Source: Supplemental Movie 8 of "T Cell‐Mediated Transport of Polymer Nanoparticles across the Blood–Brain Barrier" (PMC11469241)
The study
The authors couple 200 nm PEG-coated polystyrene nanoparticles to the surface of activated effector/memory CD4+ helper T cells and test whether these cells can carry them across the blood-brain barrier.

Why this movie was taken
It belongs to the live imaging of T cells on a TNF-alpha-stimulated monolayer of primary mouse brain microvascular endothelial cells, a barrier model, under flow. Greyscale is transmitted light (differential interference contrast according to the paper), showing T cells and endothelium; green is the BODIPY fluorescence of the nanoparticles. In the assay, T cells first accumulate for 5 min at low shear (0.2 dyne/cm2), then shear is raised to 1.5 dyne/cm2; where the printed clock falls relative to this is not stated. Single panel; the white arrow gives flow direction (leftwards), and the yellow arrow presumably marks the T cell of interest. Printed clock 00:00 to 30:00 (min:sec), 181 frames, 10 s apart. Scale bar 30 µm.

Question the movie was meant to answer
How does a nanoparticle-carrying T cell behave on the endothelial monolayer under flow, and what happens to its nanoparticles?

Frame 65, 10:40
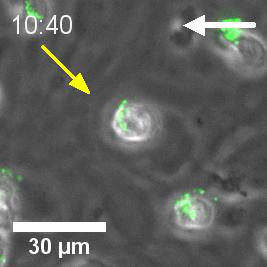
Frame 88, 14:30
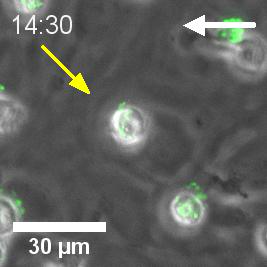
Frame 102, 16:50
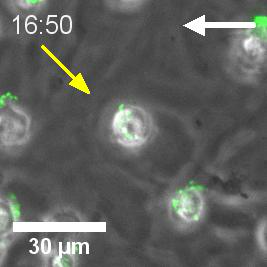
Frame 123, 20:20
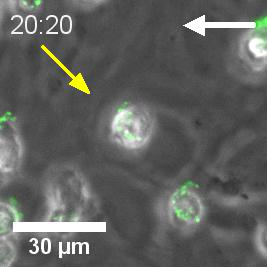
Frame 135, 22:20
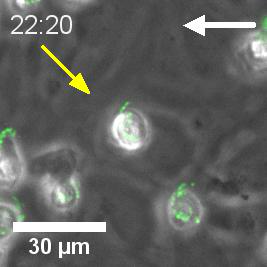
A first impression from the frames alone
Margin particles travel round a stationary cell toward its upstream side, against the flow. Seen: the arrowed cell barely translates, yet its peripheral particles form a strip on the downstream flank at 10:40, a row over the cross-flow side at 22:20-25:50, and separate spots reaching the upstream margin at 28:30-30:00. A second group stays over the body. The rounded cell at the downstream edge also shifts its granules from its trailing pole to its upstream flank between 12:00 and 14:30, and they then stay there. Earlier notes treated these as particles riding a moving margin, not as a slow one-way circulation. Simple drag should push surface cargo downstream. Inference: candidates are whole-cell rotation, cortical flow toward a re-oriented rear, or shear-driven membrane circulation. Adherent lipid vesicles under shear can move membrane downstream over the top and back upstream along the sides; whether a T cell with an actin cortex can do this is a guess.

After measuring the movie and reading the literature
Particle row stretches upstream around a stationary cell
On one T cell that stayed in place under flow, a short row of surface-bound nanoparticles kept its place for over ten minutes and then spread out around the cell edge toward the oncoming flow, which looks more like stretching by an active cell than a slow circulation of its surface, although the cause was not tested.

What was not tested comes first. Flow was never stopped or reversed and nothing marks membrane, cortex or nucleus, so this movie cannot show why the particles move. The result rests on 1 of 6 cells measured.

The first reader saw margin particles travelling round a stationary T cell toward its upstream side, and suggested slow one-way circulation. The movement is real on the arrowed cell, but it is later than stated and looks more like stretching. The outer cluster holds at 110-120 degrees, between cross-flow and downstream, from about frame 50 to 125. From about frame 127 its leading end advances from about 95 to 6 degrees in nine minutes, about 1.4 µm per minute. Spots separate as it does so. The thresholded trailing end stays at 123-137 degrees over most of this time, but the outermost spots trail at only 90-123 degrees in the last two minutes, so the anchor is not firm at the end. Green shows no trend and background sharpness is steady.

The second cell does not show the claimed lasting shift. Its horizontal offset is +2.7 px early, about zero midway and +1.5 to +2.9 px late; its angle does turn upstream late, but around a very small offset. In fixed coordinates its beads move slightly downstream.

In the three other particle movies, 0 of 4 cells form such a row. One stationary cap turns 26 degrees toward upstream; the other three end turned slightly the other way.

The inner strip of the arrowed cell moves opposite to the outer row. That argues against whole-cell rotation. It does not exclude a paired circulation like that of vesicles under shear, against which the main evidence is the long standstill at presumably constant shear, and the lack of a repeat. Strong adhesion is described as suppressing such flow in vesicles. Clock zero is unsure because cells are already in view at 00:00, unlike in other movies.

The cell pulses about every 30 seconds and sends out lobes, like the "probing" cells of the paper. My best account, at about 58%, is that its shape changes drew out a bead-bearing margin or tail. A neighbour approaching from downstream may have contributed.

The text read, Figure 8 and Figures S8-S11 do not report this; Figure S7 and the images of Figures 7 and 9 were not opened. The nearest paper opened is the source itself, with cargo gathering at the uropod. What is left as new is one example of cargo spreading along a stationary cell's edge toward the flow. Interest is modest.

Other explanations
1. Shear-driven membrane circulation (about 9%). For: flank beads move upstream; the inner strip goes round the opposite flank, as paired circulation could give; the tail may move late; Movie 6 arrowed cell turns slightly upstream. Against: over 10 min standstill at presumably constant shear, a stationary bright point at about 93 deg, no row on 5 of 6 cells, two of four other cells turning the other way; strong adhesion suppresses flow effects even in vesicles.
2. Cortical flow toward a newly placed rear (about 13%). For: cargo gathers at uropods here. Against: the beads end dispersed. Not separable from the best explanation without a cortex marker.
3. Pull by or response to the neighbouring T cell (about 10%). For: it approaches from downstream during frames 140-164. Against: extension starts at about 127-133, before it is close; no contact with the row is seen.
4. Whole-cell rotation (about 3%). Against: inner and outer groups turn opposite ways.
5. Focus, drift or overlay artefact (about 7%). For: spots change visibility between frames and the inner group is swamped by white. Against: drift is a few px, background sharpness SD 0.2 against 7.2 in the cell, and the row grows progressively.

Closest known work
Nearest opened: PMC11469241 (source, passages): same cells and particles, cargo gathering at the uropod of migrating cells, and probing cells. Left as new: on 1 stationary cell the cargo spreads as a row along the margin toward the flow.
PMC10651737 (opened, passages): review of upstream migration on ICAM-1 with a detached uropod as wind vane. Same: T-cell polarity under flow. Differs: migrating cells, no surface particles.
PMC13597639 (opened, passages): adhered vesicles under shear tank-tread; strong adhesion suppresses flow effects. Differs: modelled lipid vesicles without cortex.
Abstract only: PMC6527389 (CD4 T cells migrate upstream after arrest); PMC12849310 (in detached Dictyostelium the cortex flows but surface particles do not move, which weighs against cortical flow carrying beads); PMC5299216 (beads on fibroblast lamellipodia moved by actin polymerisation, no flow); PMC3131241 (flotillin domains reorganise in stimulated T cells, no beads or flow).

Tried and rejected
Bead-minus-body angle alone: turns toward upstream on 3 of 6 cells (main arrowed 133 to 63; main rounded 76 to 38; Movie 6 arrowed 84 to 58) but it cannot tell stretching from travel, and is poorly defined for the rounded cell where the offset is 2-3 px. Body centroids include the halo, so a fixed centre was used for the arc. Thresholded arc ends are noisy: they read about 80 deg at frames 61-96 where the kymograph shows no spots, and the late trailing end disagrees with the outermost spot lists. Inner-group angles after about frame 130 were not relied on. First centroid script failed and was rewritten as a check. Two of ten literature searches returned largely unrelated papers, so absence in print is weakly tested. A last re-reading of the source returned nothing because calls had run out.

